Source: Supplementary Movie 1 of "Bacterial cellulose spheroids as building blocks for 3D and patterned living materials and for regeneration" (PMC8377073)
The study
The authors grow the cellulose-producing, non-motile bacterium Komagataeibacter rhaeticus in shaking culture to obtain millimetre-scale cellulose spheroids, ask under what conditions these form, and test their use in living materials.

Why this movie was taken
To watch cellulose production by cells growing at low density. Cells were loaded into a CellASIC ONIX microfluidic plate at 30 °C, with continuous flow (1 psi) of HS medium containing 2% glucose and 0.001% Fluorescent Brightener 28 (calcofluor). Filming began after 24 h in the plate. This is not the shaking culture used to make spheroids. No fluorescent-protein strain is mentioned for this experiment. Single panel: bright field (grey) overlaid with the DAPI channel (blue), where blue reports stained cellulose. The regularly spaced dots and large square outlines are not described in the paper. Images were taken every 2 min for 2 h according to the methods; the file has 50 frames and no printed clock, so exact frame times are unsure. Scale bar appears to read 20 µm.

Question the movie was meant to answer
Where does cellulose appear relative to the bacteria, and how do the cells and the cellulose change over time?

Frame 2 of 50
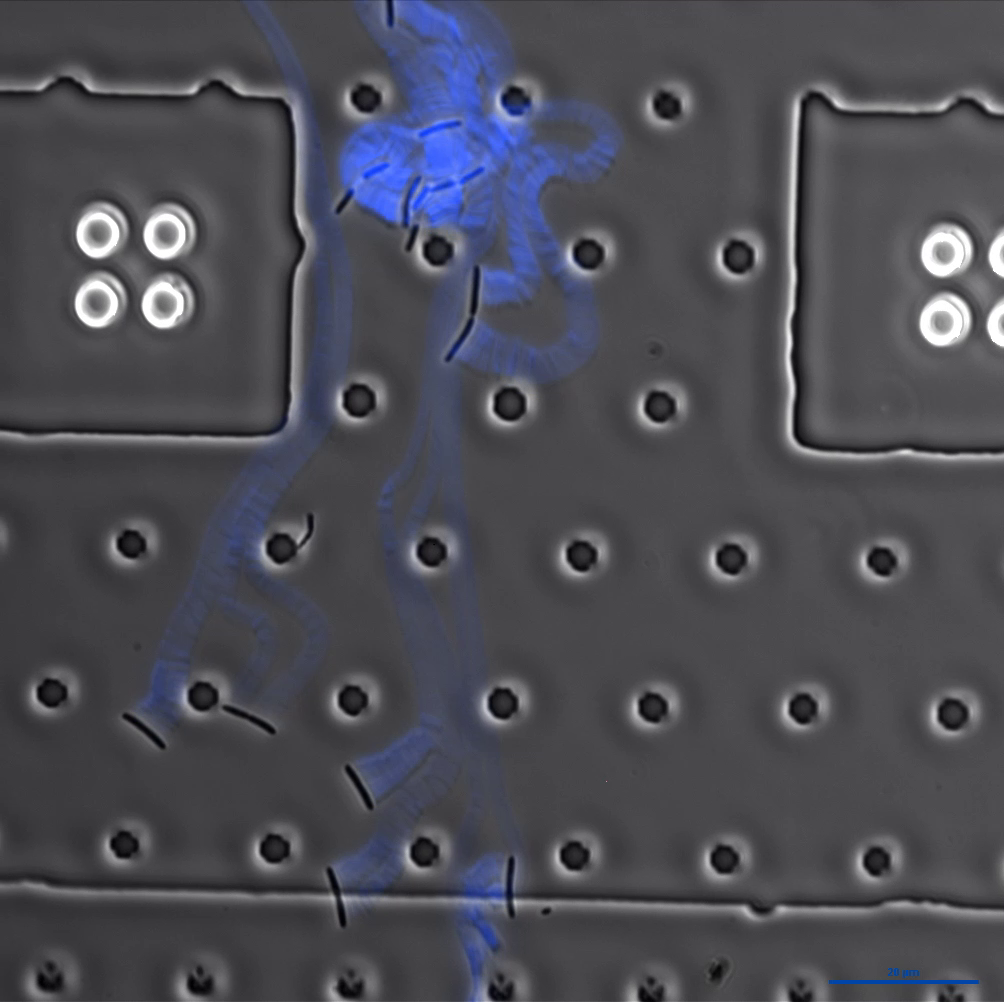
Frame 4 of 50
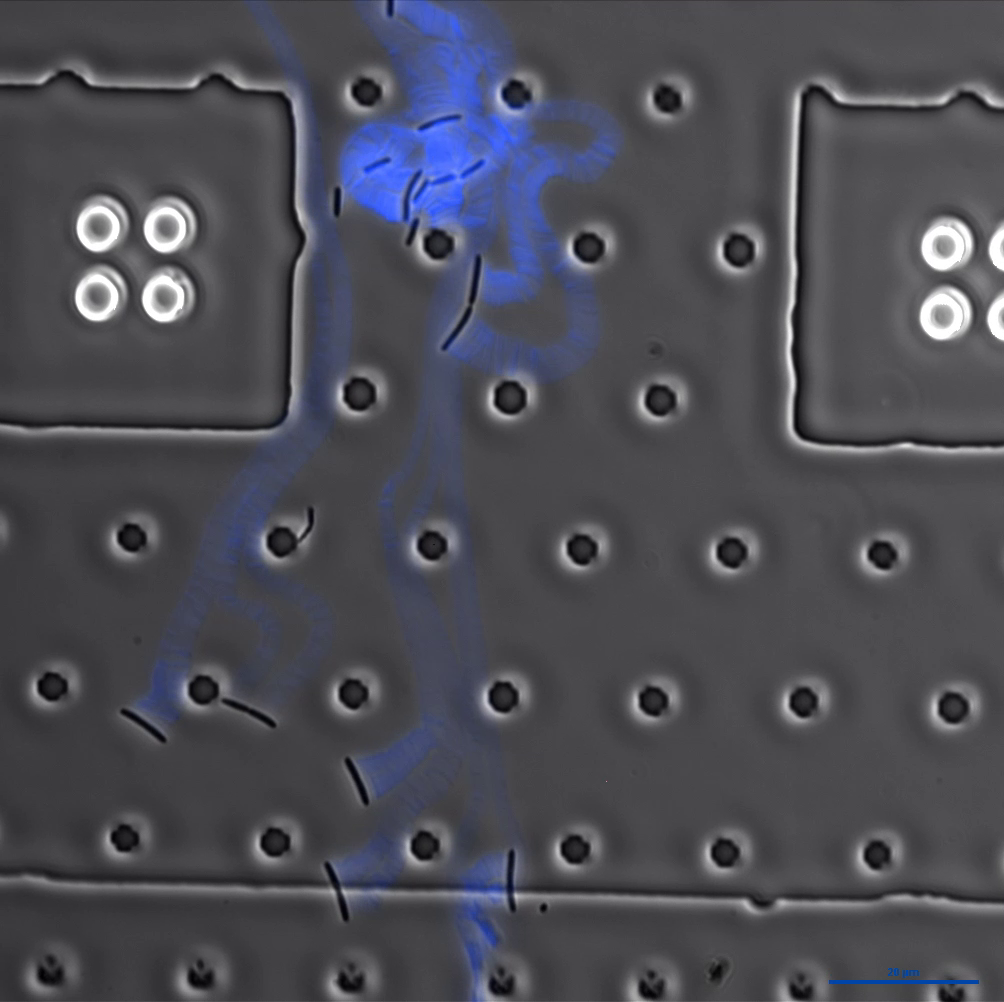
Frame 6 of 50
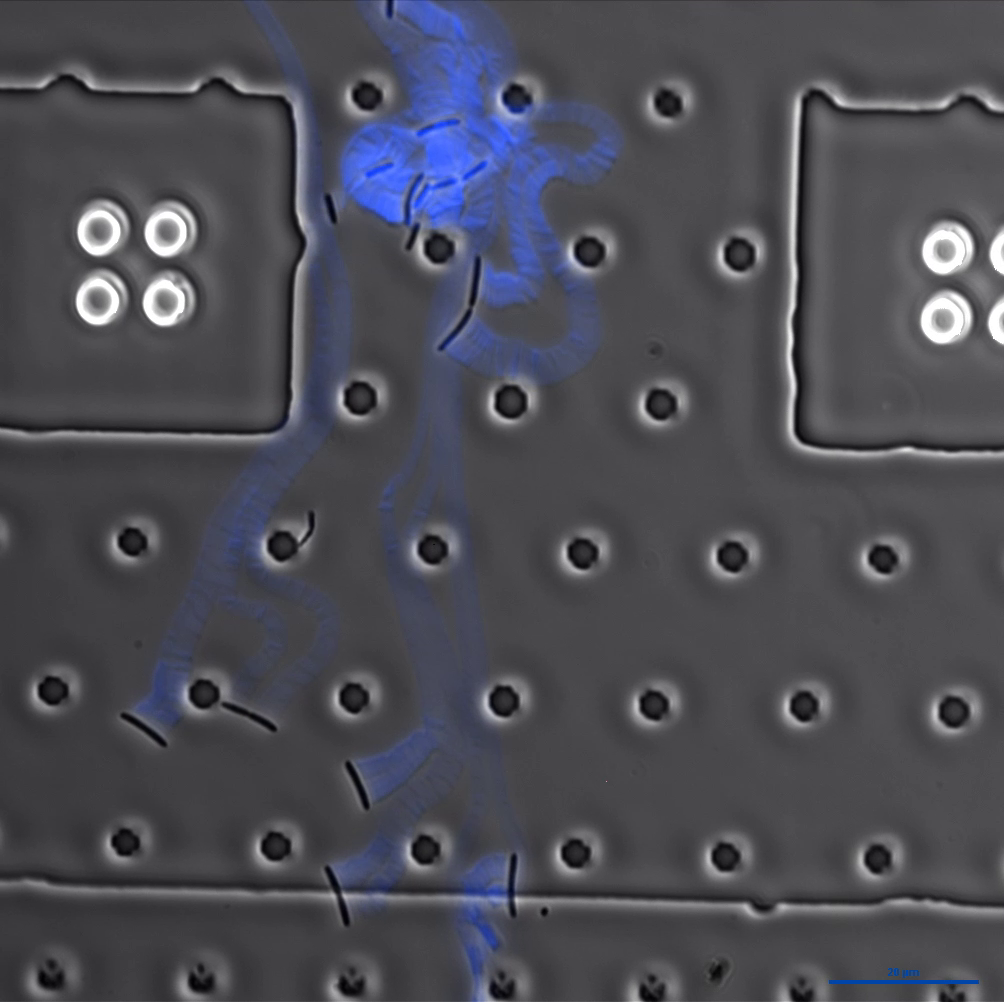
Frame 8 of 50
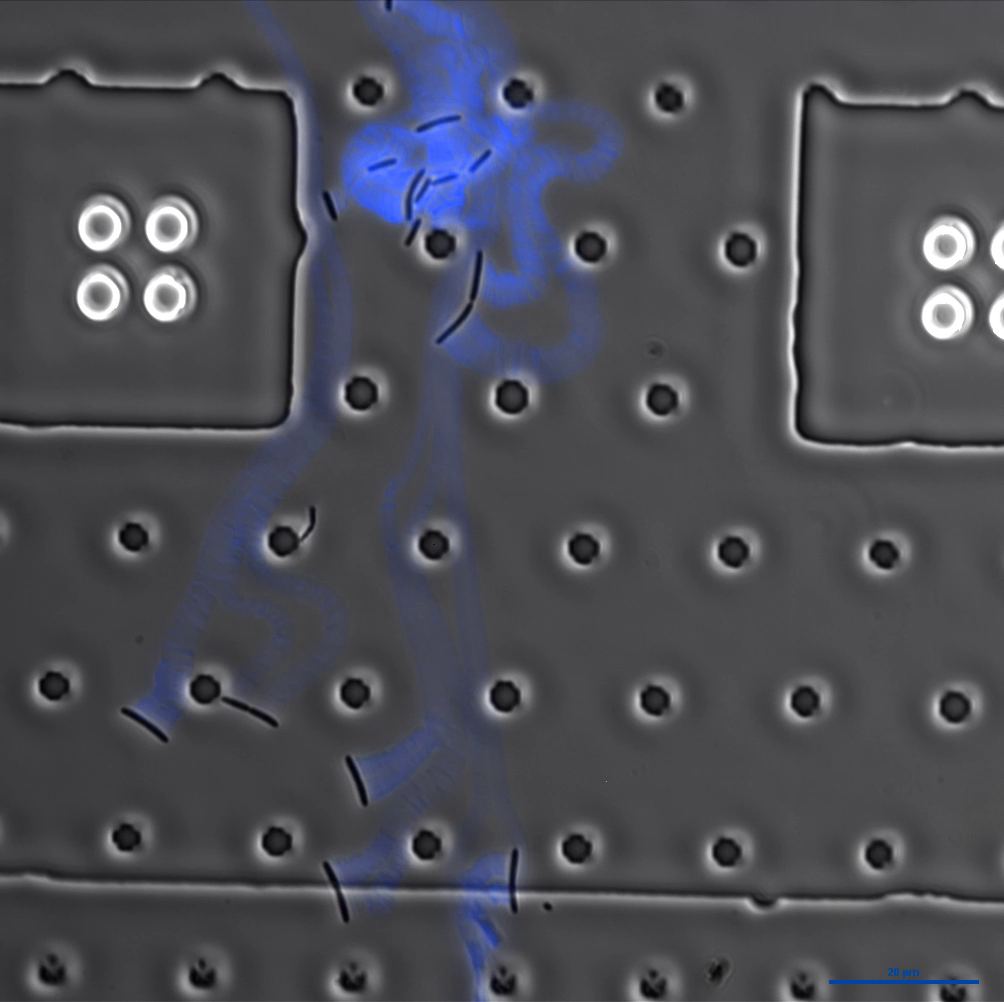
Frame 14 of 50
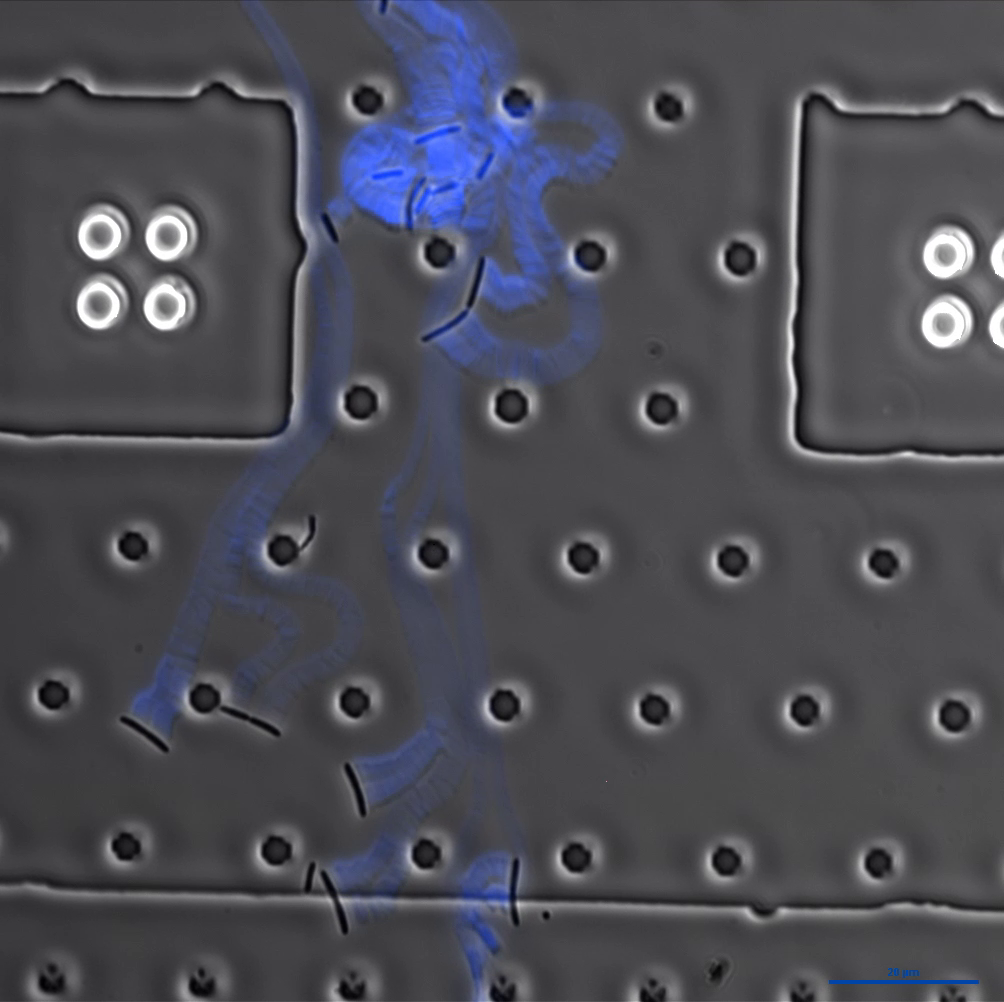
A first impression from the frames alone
A joined pair of non-motile cells turns and advances several micrometres upstream. Seen: relative to the adjacent post, the shared joint moves very roughly 4-5 µm upstream over the movie by eye, and the lower free end moves farther. Both sisters turn about 40° in the same sense. The bend between them sharpens and then relaxes, so its net change is small. Their loop of cellulose lies on the downstream side, and progress stops after about frame 34. Inference: accumulating cellulose braced against the older loop and mass pushes the pair as one body. Drag toward the downstream cells predicts the opposite. Low or recirculating flow behind the mass and post, or a retracting strand from the upper sister, could also contribute.

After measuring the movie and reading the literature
Bacterial pair moves upstream as its cellulose lengthens
One joined pair of bacteria that cannot swim moved a few micrometres against the apparent current while new cellulose filled the space behind it, which fits the cellulose-driven pushing that the authors already describe.

No flow-off, flow-reversal or cellulose-free control exists, so what drives this motion is untested. What can be tested is the motion itself, for 1 pair in 1 movie.

The pair does move. With posts steady to about 0.04 µm, the joint moves 3.5 µm, the lower pole 9.2 µm and the upper pole 3.7 µm in frames 2-34; the sisters turn 51° and 32° in the same sense. The bend rises from 28° to about 50° and ends near 44°, so the reader's 'small net change' is wrong. The advance slows gradually. Of 11 reliably followed rods, only the two pair members moved more than 1 µm up the image; 0 of 9 others did.

'Upstream' rests on 1 tracer: a rod leaves the mass and a similar one appears 43 µm lower in each of the next two frames. That they are one cell is inferred, and flow directly behind the pair is unmeasured.

Cellulose thrust is the best explanation, about 80%. The lower sister leaves new stained ribbon behind it while the old loop hardly moves. After gain correction, ribbon area rises from 23.6 to 70.5 µm² and then stops with the pair; 4-frame increments of area and advance correlate at 0.86, though geometry links them partly. Cell elongation is too small.

Some measurements go against a neat account. Most old bands shift slightly away from the cell, as recoil would give, but one moves the other way and most keep shifting after the halt, so I drop recoil as evidence. The strand beside the pair moves left with it (correlation 0.78-0.90), but parts move on after the halt; it may be pushed by the pair or move with it, and a pull by it is the main rival. The wall cell still advances 3.8 µm after frame 34, so the halt is not field-wide, but stall and a pause in synthesis cannot be separated.

The mechanism is already in the source. The paper says these bacteria migrate at the microscale by cellulose propulsion, and in peer review the authors say they saw it in their time-lapse, citing Brown 1976, which I could not open. PMC7811197, which I opened, repeats that extrusion is believed to propel the whole cell. Fig. 1d shows other cells. What remains is a measured example: one pair's turn, direction and halt. The other movies opened are macroscopic.

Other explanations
1. Pull by, or shared motion with, the neighbouring strand, about 12%. For: strand edge and lower pole move together (correlation 0.78-0.90 at three rows), and parts of the strand move on after the pair halts. Against: the strand bends outward with the pair rather than straightening, and the pull would not by itself lay ribbon in step.

2. Reversed local flow, about 4%. Against: 1 tracer of 1 goes image-down, with an interpolated path about 5 µm from the lower pole, and eddies behind a post are not expected at so low a Reynolds number (established knowledge). For: nothing was measured directly behind the pair.

3. Cell elongation or division thrust, about 2%: under 1 µm per sister against 9.2 µm at the pole.

4. Drift, focus or display, about 1%: posts within 0.04 µm; poles tracked in the red bright-field channel; ribbon area survives gain correction.

5. Drag by downstream cells predicts the opposite sign, about 1%.

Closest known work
Nearest opened: PMC8377073 (source). Same movie and same mechanism stated. Left as new: only the measurements of 1 pair, namely its turn, its motion against the apparent flow, and its local halt.

PMC7811197 (opened, passages): extrusion of crystalline cellulose exerts a force believed to propel the whole Gluconacetobacter cell; differs in being cryo-tomography, not live motion. It cites Haigler 1982 on brighteners altering assembly, not read.

PMC12676291 (opened, passages): calcofluor time-lapse of K. xylinus fibrils in a microfluidic device; no cell propulsion in the passages read.

PMC6559022 (opened by keyword, no match).

Brown et al. 1976, PNAS 73:4565, cited by the authors; tried as PMC431544, not in the open collection, so not read.

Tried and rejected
The first pair segmentation merged a neighbouring rod until about frame 9; fixed in a check. Post thresholding and 2D patch tracking failed with code errors; replaced by post centroids and 1D band correlation. Nearest-rod tracking of a top-edge cell gave no motion and is not used. Strand edge at y=285 could include the pair itself and was replaced by rows above it. Reader's equal 40° turn and small net bend change rejected. Recoil of old bands dropped as evidence because it continues after the halt. A field-wide halt rejected because the wall cell goes on.

